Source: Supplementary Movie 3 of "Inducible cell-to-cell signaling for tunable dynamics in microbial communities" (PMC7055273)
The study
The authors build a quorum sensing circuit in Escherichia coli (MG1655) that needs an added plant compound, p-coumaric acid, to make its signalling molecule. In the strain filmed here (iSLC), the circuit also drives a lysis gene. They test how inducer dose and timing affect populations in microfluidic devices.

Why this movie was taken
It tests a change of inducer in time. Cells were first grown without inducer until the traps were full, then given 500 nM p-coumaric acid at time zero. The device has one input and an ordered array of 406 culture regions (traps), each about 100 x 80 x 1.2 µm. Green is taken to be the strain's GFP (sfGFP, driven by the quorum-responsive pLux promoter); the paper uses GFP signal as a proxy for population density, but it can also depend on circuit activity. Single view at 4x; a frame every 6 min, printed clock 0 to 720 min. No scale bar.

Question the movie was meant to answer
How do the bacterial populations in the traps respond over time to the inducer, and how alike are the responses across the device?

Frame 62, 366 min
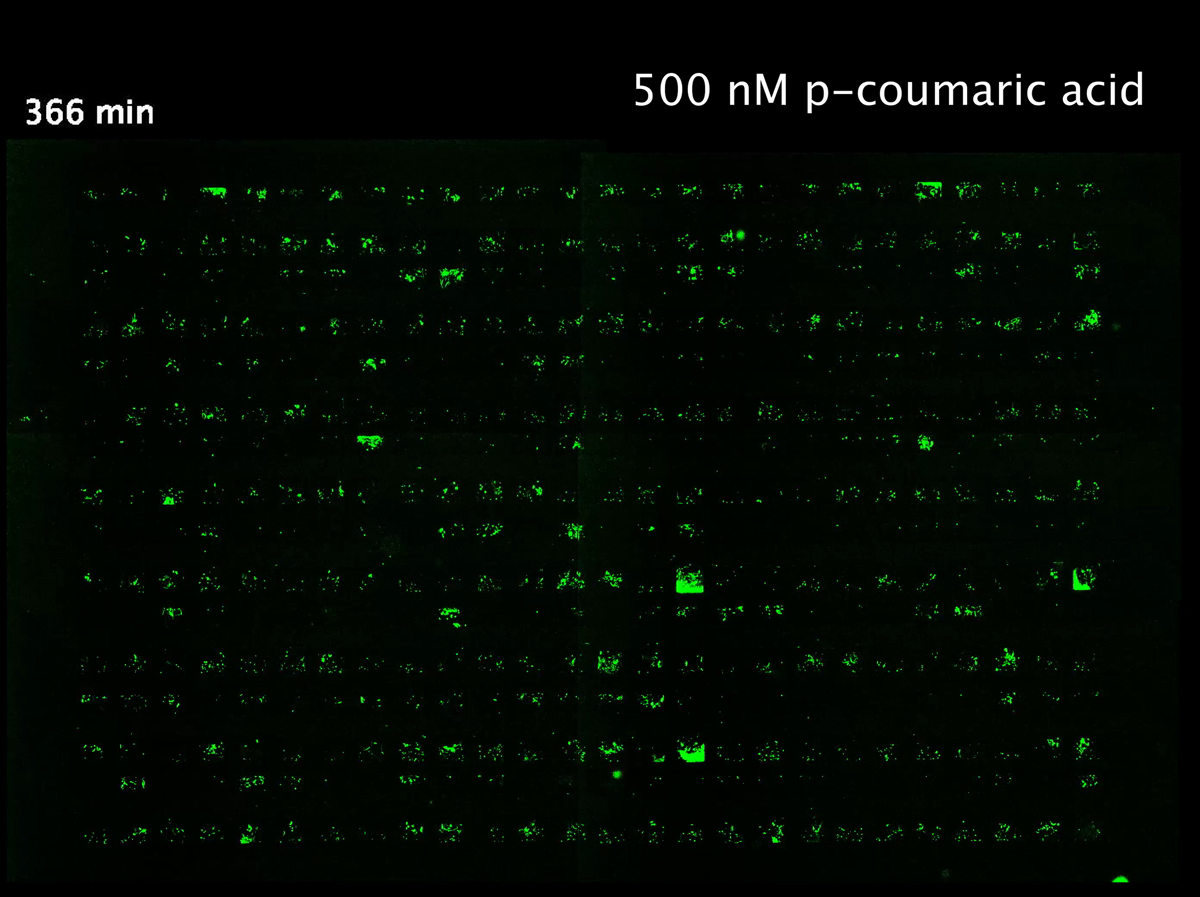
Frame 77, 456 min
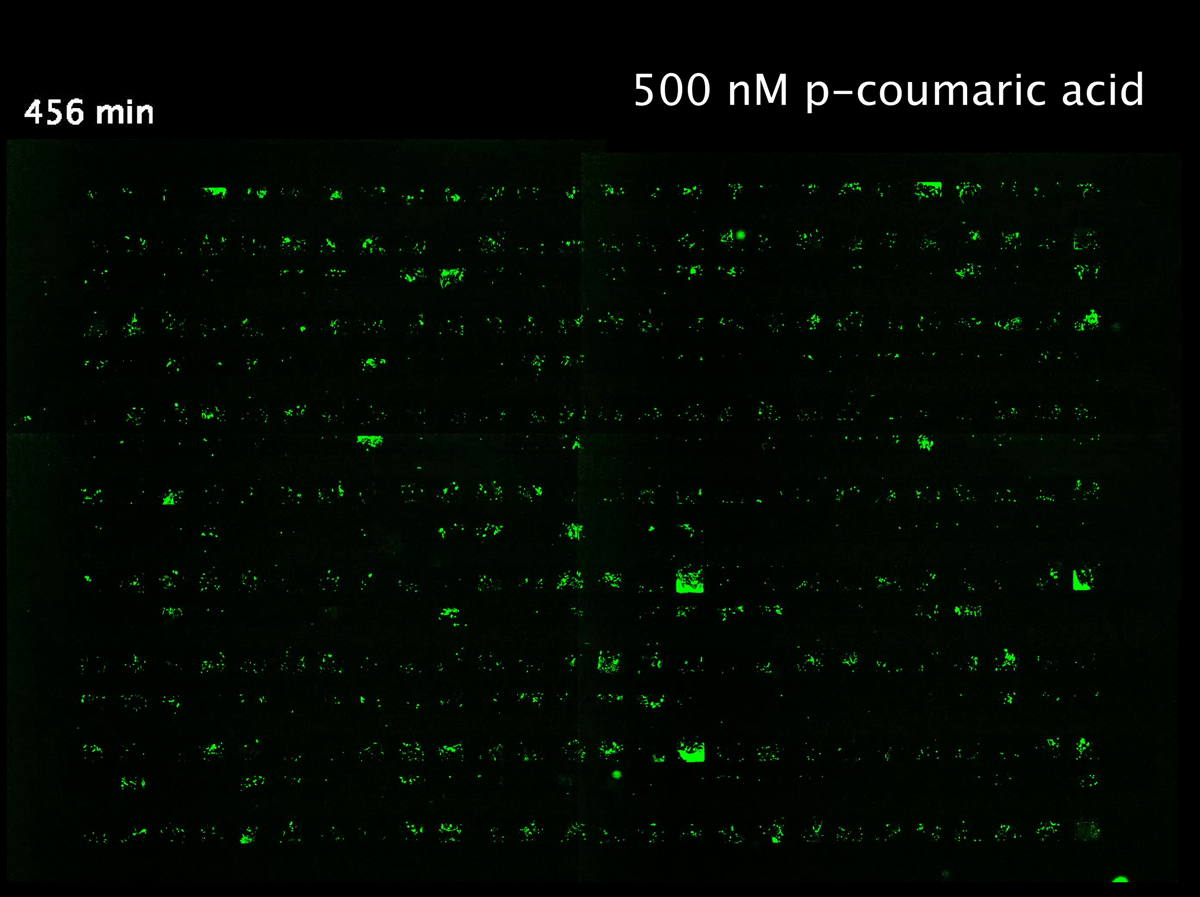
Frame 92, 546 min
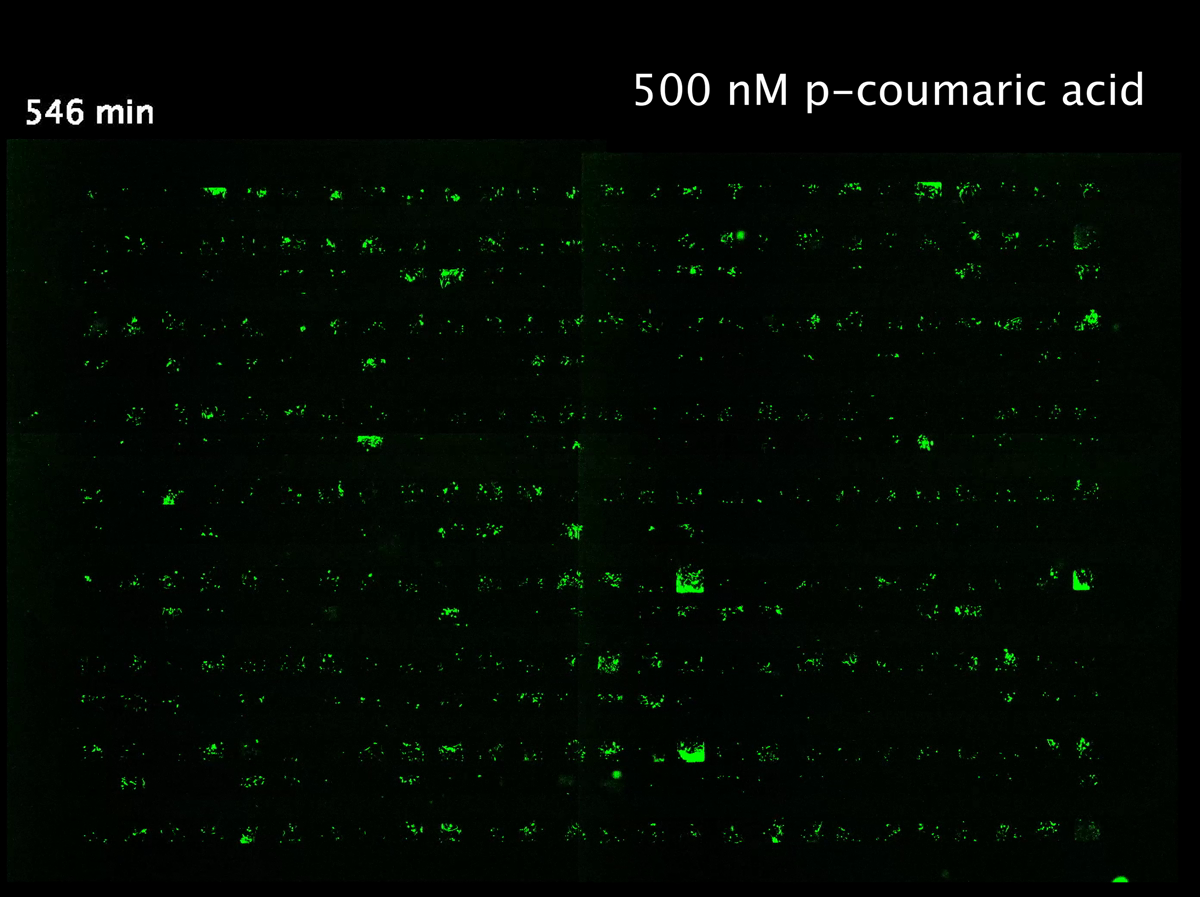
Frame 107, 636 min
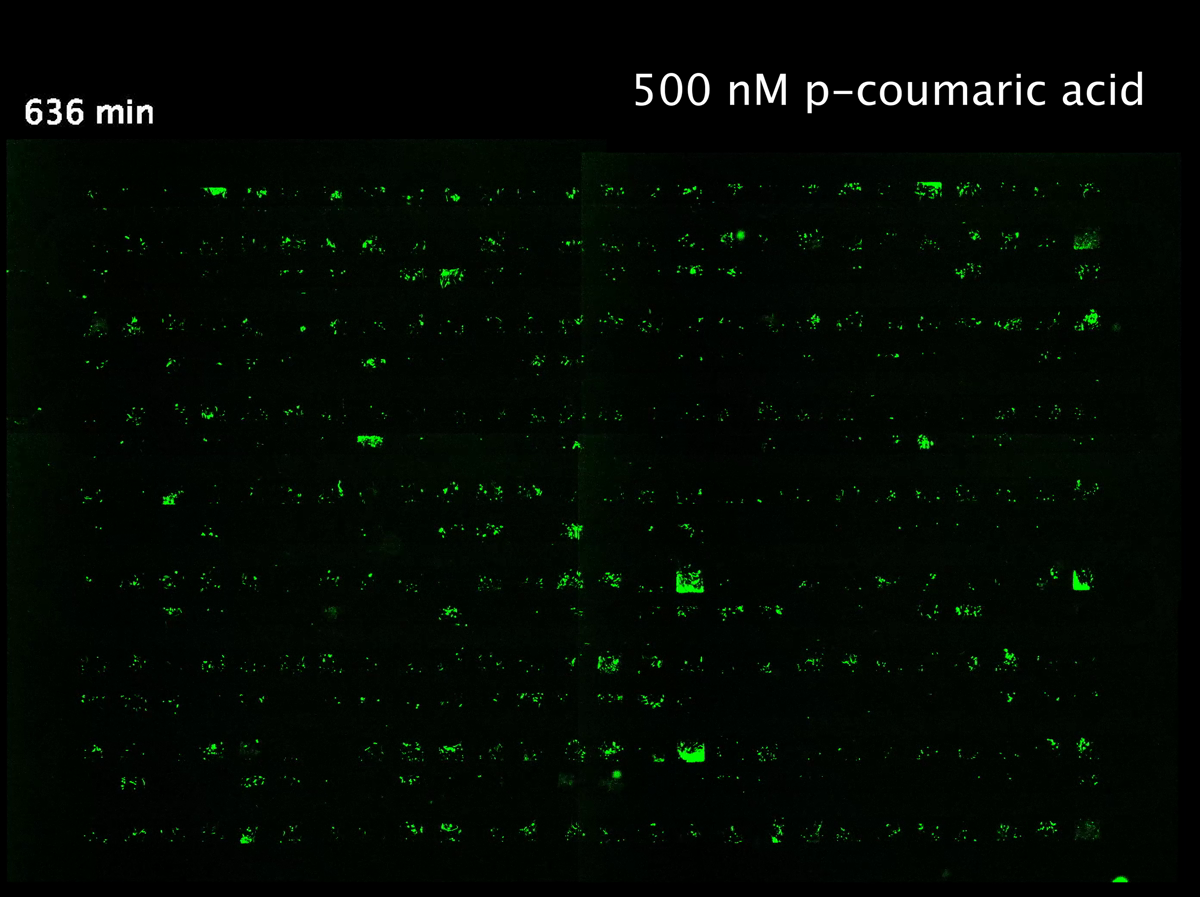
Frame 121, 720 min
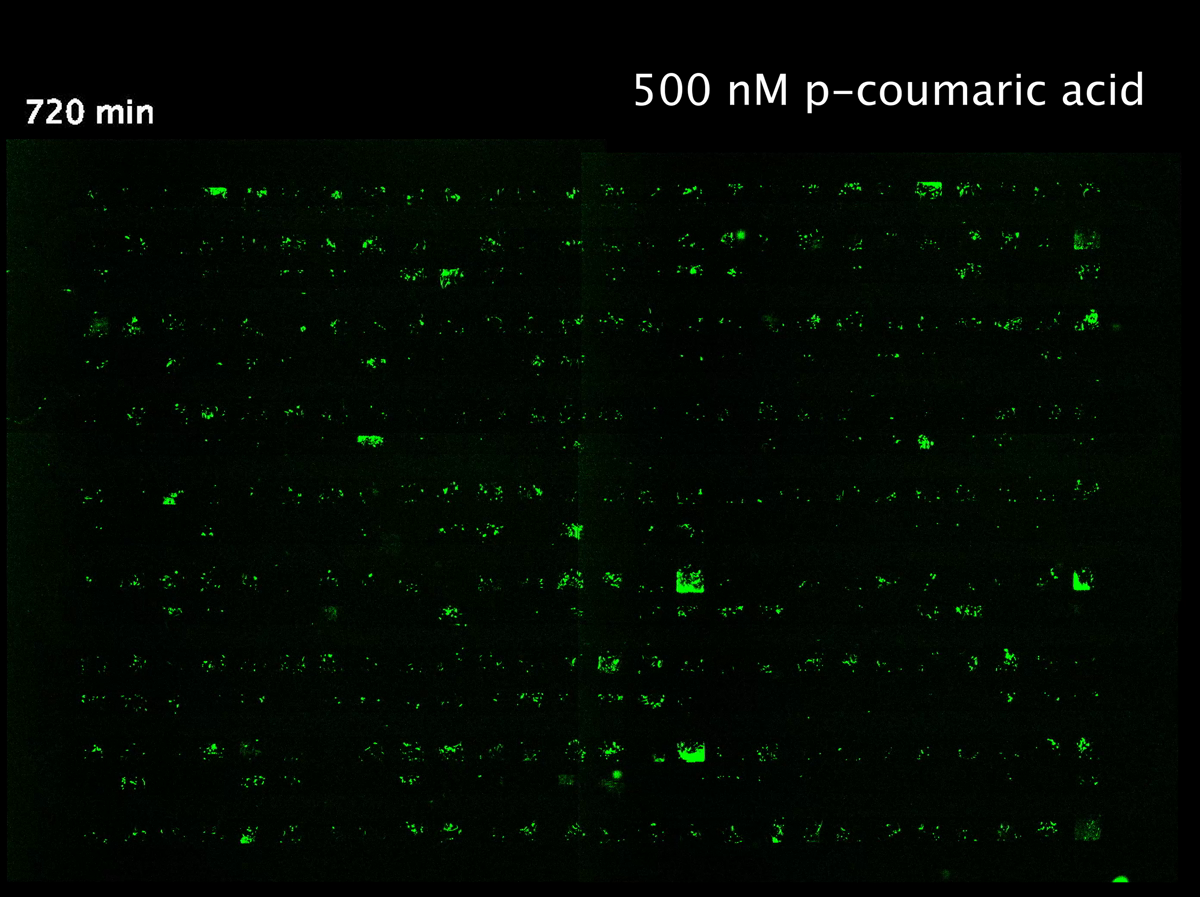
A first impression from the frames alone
Possible private second pulses under constant high inducer. The bottom-row haze rises to about 480 min, dips to about 590 min and rises again. The second-row fill appears near 530 min, peaks near 660 min and then loses about a third by 696 min. These rises and falls out of step could be individual lysis-recovery cycles at a dose intended to stop cycling, hidden in device averages. Outflow, focus drift or changing pLux activity remain possible, and neither trap shows several complete cycles.

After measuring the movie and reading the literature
A few kill-switch survivors regrow; one pulses
After a chemical signal made nearly all engineered bacteria burst across about 400 tiny chambers, a glowing population slowly came back in roughly eight chambers, and in one of those eight it rose, fell by about half and rose again while its neighbours stayed dark.

What could not be tested comes first. At 500 nM there is no transmitted-light channel, no constitutive reporter and no imaging past 720 min, so a fall in fluorescence cannot be shown to be lysis.

Inducer makes nearly every population burst: fluorescence peaks at about 60-70 min and has mostly collapsed by about 200 min, leaving bright debris that does not move. The question was whether two traps at the right edge later pulse on their own.

Both regrow. With debris masked and local background removed, the last bottom-row trap rises from about 300 min, peaks at 486, loses 47% by 588 and passes its earlier peak by 720 min. The glowing area follows, and dead neighbours show nothing at those times. The second-row trap begins near 450 min, peaks near 660 and loses only 15-18% by the mean measures; 'a third' applies only to the unmasked median, and part of the change is a sideways shift. One trap therefore has a clear rise, fall and rise, and the other a plateau with a small dip.

They are not alone. About six more traps refill slowly without a clear dip, four seen in close-up and two from traces and the whole field. So about 8 of 406 regrow (2%), 1 of 8 rises, falls and rises, and 0 of 8 completes two later cycles. The count is consistent with the paper's statement that more than 97% of traps died. Figure 3 does not show the regrowth: its stills stop at 6 h and none of its 104 traces visibly turns up.

Movie 1 gives partial support at a lower dose. At 110 nM 3 of 14 traps refill with visible cells and GFP dips at different times. None of 14 refills at 330 nM, too few to test a 2% rate. Against a lysis reading, transmitted texture there hardly changes at the dips. The paper's heatmaps plot this recovery, and one at 871 nM, without trap-by-trap discussion.

Partial lysis is my leading reading of the single dip, at slightly under even odds; outflow and changing promoter activity remain open. Sustained private cycling is unlikely on this count. Non-lysing escapees, known under constant induction of another lysis-causing gene, could explain the steady risers. Repeated lysis and recovery is known from a simpler lysis circuit.

What is left as new is small: when survivors of this kill switch come back, and one trap that falls and recovers. Longer imaging with transmitted light and a constitutive reporter, then re-challenge and sequencing of recovered cells, would decide it.

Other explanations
1. Outflow or rearrangement (cells leave through the open side): FOR, r2c26's loss comes with a left-right shift; AGAINST, r16c26 halves over about 100 min with no obvious bulk shift. ~30% for r16c26, ~60% for r2c26.
2. Change in pLux/GFP activity per cell at steady density: FOR, GFP is promoter-driven, and Movie 1's transmitted texture changes little at GFP dips, though texture is a weak readout; AGAINST, nothing direct. ~23% for r16c26.
3. Focus, exposure or stitching drift: AGAINST, flat neighbours and background. ~2%.
4. Reseeding by drifting cells, for the origin of regrowth: FOR, a streak appears in a channel near r4c1, and r15c13 and r15c14 are adjacent; AGAINST, most regrowing traps are isolated. ~20%.
5. Non-lysing mutants, for the steady risers: FOR, 6 of 8 show no clear dip; AGAINST, r16c26 falls. Cannot be tested here.

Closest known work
PMC7055273 (source, opened): nearest. Same strain; reports <3% surviving traps, plots regrowth at 110 and 871 nM, and ~200 min synchronized cycles at 15 nM. Left as new: the time course of survivor regrowth at 500 nM, and one rise-fall-rise trap.
PMC2912849 (Marguet 2010, passages opened): lysis-gene E. coli cultures lyse, recover and oscillate without the quorum genes, probably through plasmid amplification. Same: repeated lysis and recovery. Differs: bulk or solid-phase culture, no high-dose kill, no isolated traps.
PMC11411163 (Liguori 2024, passages opened): prolonged static induction of a lysis-causing toxin gene selects sequenced non-lysing mutants. Same: regrowth under constant induction. Differs: PFO toxin; no second pulse in the passages read.
PMC10183009 (abstract only, not opened): large-scale circuit oscillations.

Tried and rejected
Whole-device mean stays near 8-9 late and hides the events. Focus or exposure drift rejected by neighbours. Frame repeats: none. Speck-driven signal rejected by masking. Bright r10c16 has a noisy late median rise of 9.8 but only 2.0 after masking and static texture, so it is not counted; r14c16 is static too. Log-fit doubling times (47-50 min first rises, 92 min second rise in r16c26) depend on the baseline and are not used. Four literature searches found no closer paper.

